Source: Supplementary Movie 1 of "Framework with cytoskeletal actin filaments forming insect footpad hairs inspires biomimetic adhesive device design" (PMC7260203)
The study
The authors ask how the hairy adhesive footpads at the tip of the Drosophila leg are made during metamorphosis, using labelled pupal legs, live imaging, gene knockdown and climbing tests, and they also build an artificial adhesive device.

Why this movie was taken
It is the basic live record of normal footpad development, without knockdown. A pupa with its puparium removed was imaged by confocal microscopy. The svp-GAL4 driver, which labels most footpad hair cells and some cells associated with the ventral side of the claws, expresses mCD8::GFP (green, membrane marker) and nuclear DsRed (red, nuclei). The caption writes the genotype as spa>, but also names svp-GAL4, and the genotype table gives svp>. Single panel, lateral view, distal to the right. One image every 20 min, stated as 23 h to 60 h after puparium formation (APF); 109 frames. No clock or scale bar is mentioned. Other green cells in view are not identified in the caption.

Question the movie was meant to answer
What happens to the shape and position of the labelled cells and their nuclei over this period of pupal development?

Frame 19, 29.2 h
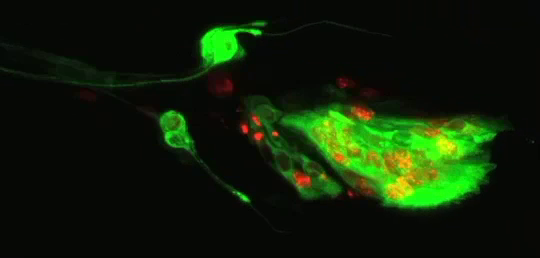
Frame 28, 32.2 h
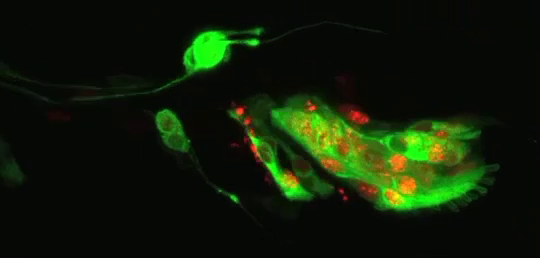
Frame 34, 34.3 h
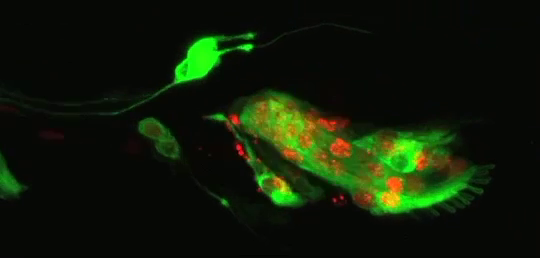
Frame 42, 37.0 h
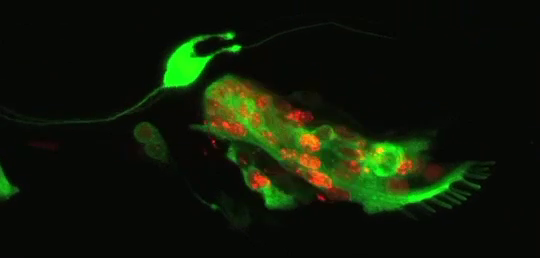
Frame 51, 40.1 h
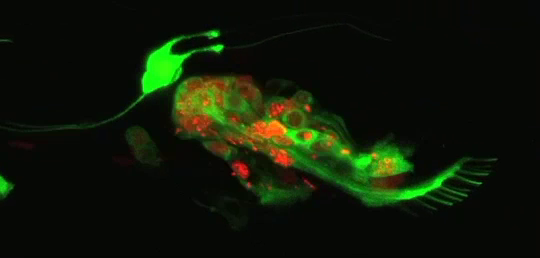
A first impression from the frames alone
Much of the exposed hair length is gained by withdrawal of the cell body from fixed tips. Seen: short hairs with blunt tips exist by 32.2 h. From about 33 to 41 h the tips hardly move along the leg axis, while the membrane arc at their bases draws back, the shafts become longer, thinner and better separated, and the lobe retreats proximally. Established: some sensory dendrites, such as those of C. elegans amphid neurons, lengthen by retrograde extension, with an anchored tip and a retreating cell body; apical matrix such as Dumpy anchors pupal appendage epithelia to cuticle. Inference: footpad hairs may use a two-step mode, actin-driven protrusion first and then retrograde drawing from tips held by apical matrix or pupal cuticle. That differs from a bristle growing purely by advancing its tip.

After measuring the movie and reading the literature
Foot hairs lengthen as their cells pull back
In the developing fly foot, hairs first poke out a little, and then most of their visible length appears because the tissue at their bases pulls away while the tips stay nearly still along the hair; the source paper already describes the fixed tips and the retreating cells.

The untested part comes first: no movie here releases a tip, removes matrix or blocks cell retreat, so anchoring and pulling remain inference. What can be tested is where the visible length of a hair comes from.

Each footpad hair is made by a single cell. An extracellular speck shows that the field drifts by about 2 px. Until frames 25-31 the edge of the pad moves outward by about 15 px on its ventral side, so advancing tips are detectable. From 34 to about 42 h the picture changes. In six of six hairs, all in one pupa, the base retreats 10-18 px along the hair axis, while tips move only 2.5-4.4 px. In five the tip slips slightly backward, so the base accounts for the whole gain. In the sixth, hair A, the tip advances 3.9 px and supplies roughly 30%. Shafts grow from about 15-20 to 29-33 px. Red nuclear signal shifts proximally by over 100 px.

Some measurements limit the claim. The tips swing 5-9 px dorsally, so they are nearly fixed only along the hair. The independent edge measure gave a smaller retreat for hair G (10 px), and failed for hair A. Seeds were placed by eye. In the Act5C knockdown movie hair P's edge retreats 40 px and its tip 14 px; hair Q's tip is still but its edge is unreliable. That is one further pupa, and not a negative control.

A projection cannot tell drawing-out of a shaft from unveiling of a process already long within the crowded pad, nor from tip growth balanced by backward sliding.

The source paper already states that processes extrude and that cell bodies then migrate proximally 'while the tips remained in fixed positions', citing this movie. Supplementary Fig. 5 shows retracted cells with long shafts in both genotypes, Supplementary Fig. 3 a cell body far from its hair, and Supplementary Fig. 4 short actin-rich tips at 28 h. The review file discusses retraction. The later Narrow paper shows matrix fibres from tarsal tip to pupal case, but normal-looking mutant hair cells at 44 h. Retrograde extension is established in worm dendrites.

The observation is therefore real and mostly reported. What is added is a count and a share: base retreat supplies all the late gain in five of six hairs and most of it in the sixth. Whether an anchored tip sets hair length is open.

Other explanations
1) Unveiling: processes already long are hidden in a thick overlapping mass and exposed as it withdraws. For: the measured base is an edge, and early frames are crowded. Against: shafts become narrower. Not excluded; 0.3 as a contributor.
2) Tilt into the image plane. For: tips swing 5-9 px. Against: six hairs of different direction gain alike; long shafts are also seen in ventral view in Fig. 1f,g. 0.1 as main cause; no depth data.
3) New material added at the tip while the whole pad slides back. Kinematics alone cannot separate this from drawing out. 0.2.
4) Ordinary tip growth. Contributes in hair A (1 of 6; +3.9 px), not in 5 of 6. Early actin-rich short tips at 28 h fit the first phase. 0.05 as the main cause after 34 h.
5) Drift. Speck still to about 2 px. 0.03.
6) Act5C-driven pull: the authors report retraction is similar in partial knockdown; untested by a full loss.

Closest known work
PMC7260203 (source, opened) is nearest: same cells, movie and kinematics in words. Left as new: per-hair numbers (6 hairs) showing the gain comes mainly from the base.
PMC10119690 (opened): Narrow matrix covers the footpad hair cells and links tarsal tip to pupal case at 30 h; mutant hair cells look normal at 44 h and break at eclosion. Takes much of the tether idea; no test of tip holding.
PMC7266619 (keyword passages): Dumpy matrix needed for cell height in the fly genital lobe; cites cuticle anchoring of wing and its hypothesis for leg. Different organ.
PMC6400498 (keyword passages): worm amphid dendrites, retrograde extension with DYF-7-anchored tips. Same mode, different cell.
PMC5561127 (abstract only): retrograde axon extension in zebrafish.

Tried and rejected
Gap-edge method failed for hair A and was unreliable for hair Q of Movie 3. First script crashed on its search range, rerun. Base of hair A differs between runs (-8.3 in a check, -9.6). Length times width conservation not used: widths are blurred. Stage drift rejected by the speck.

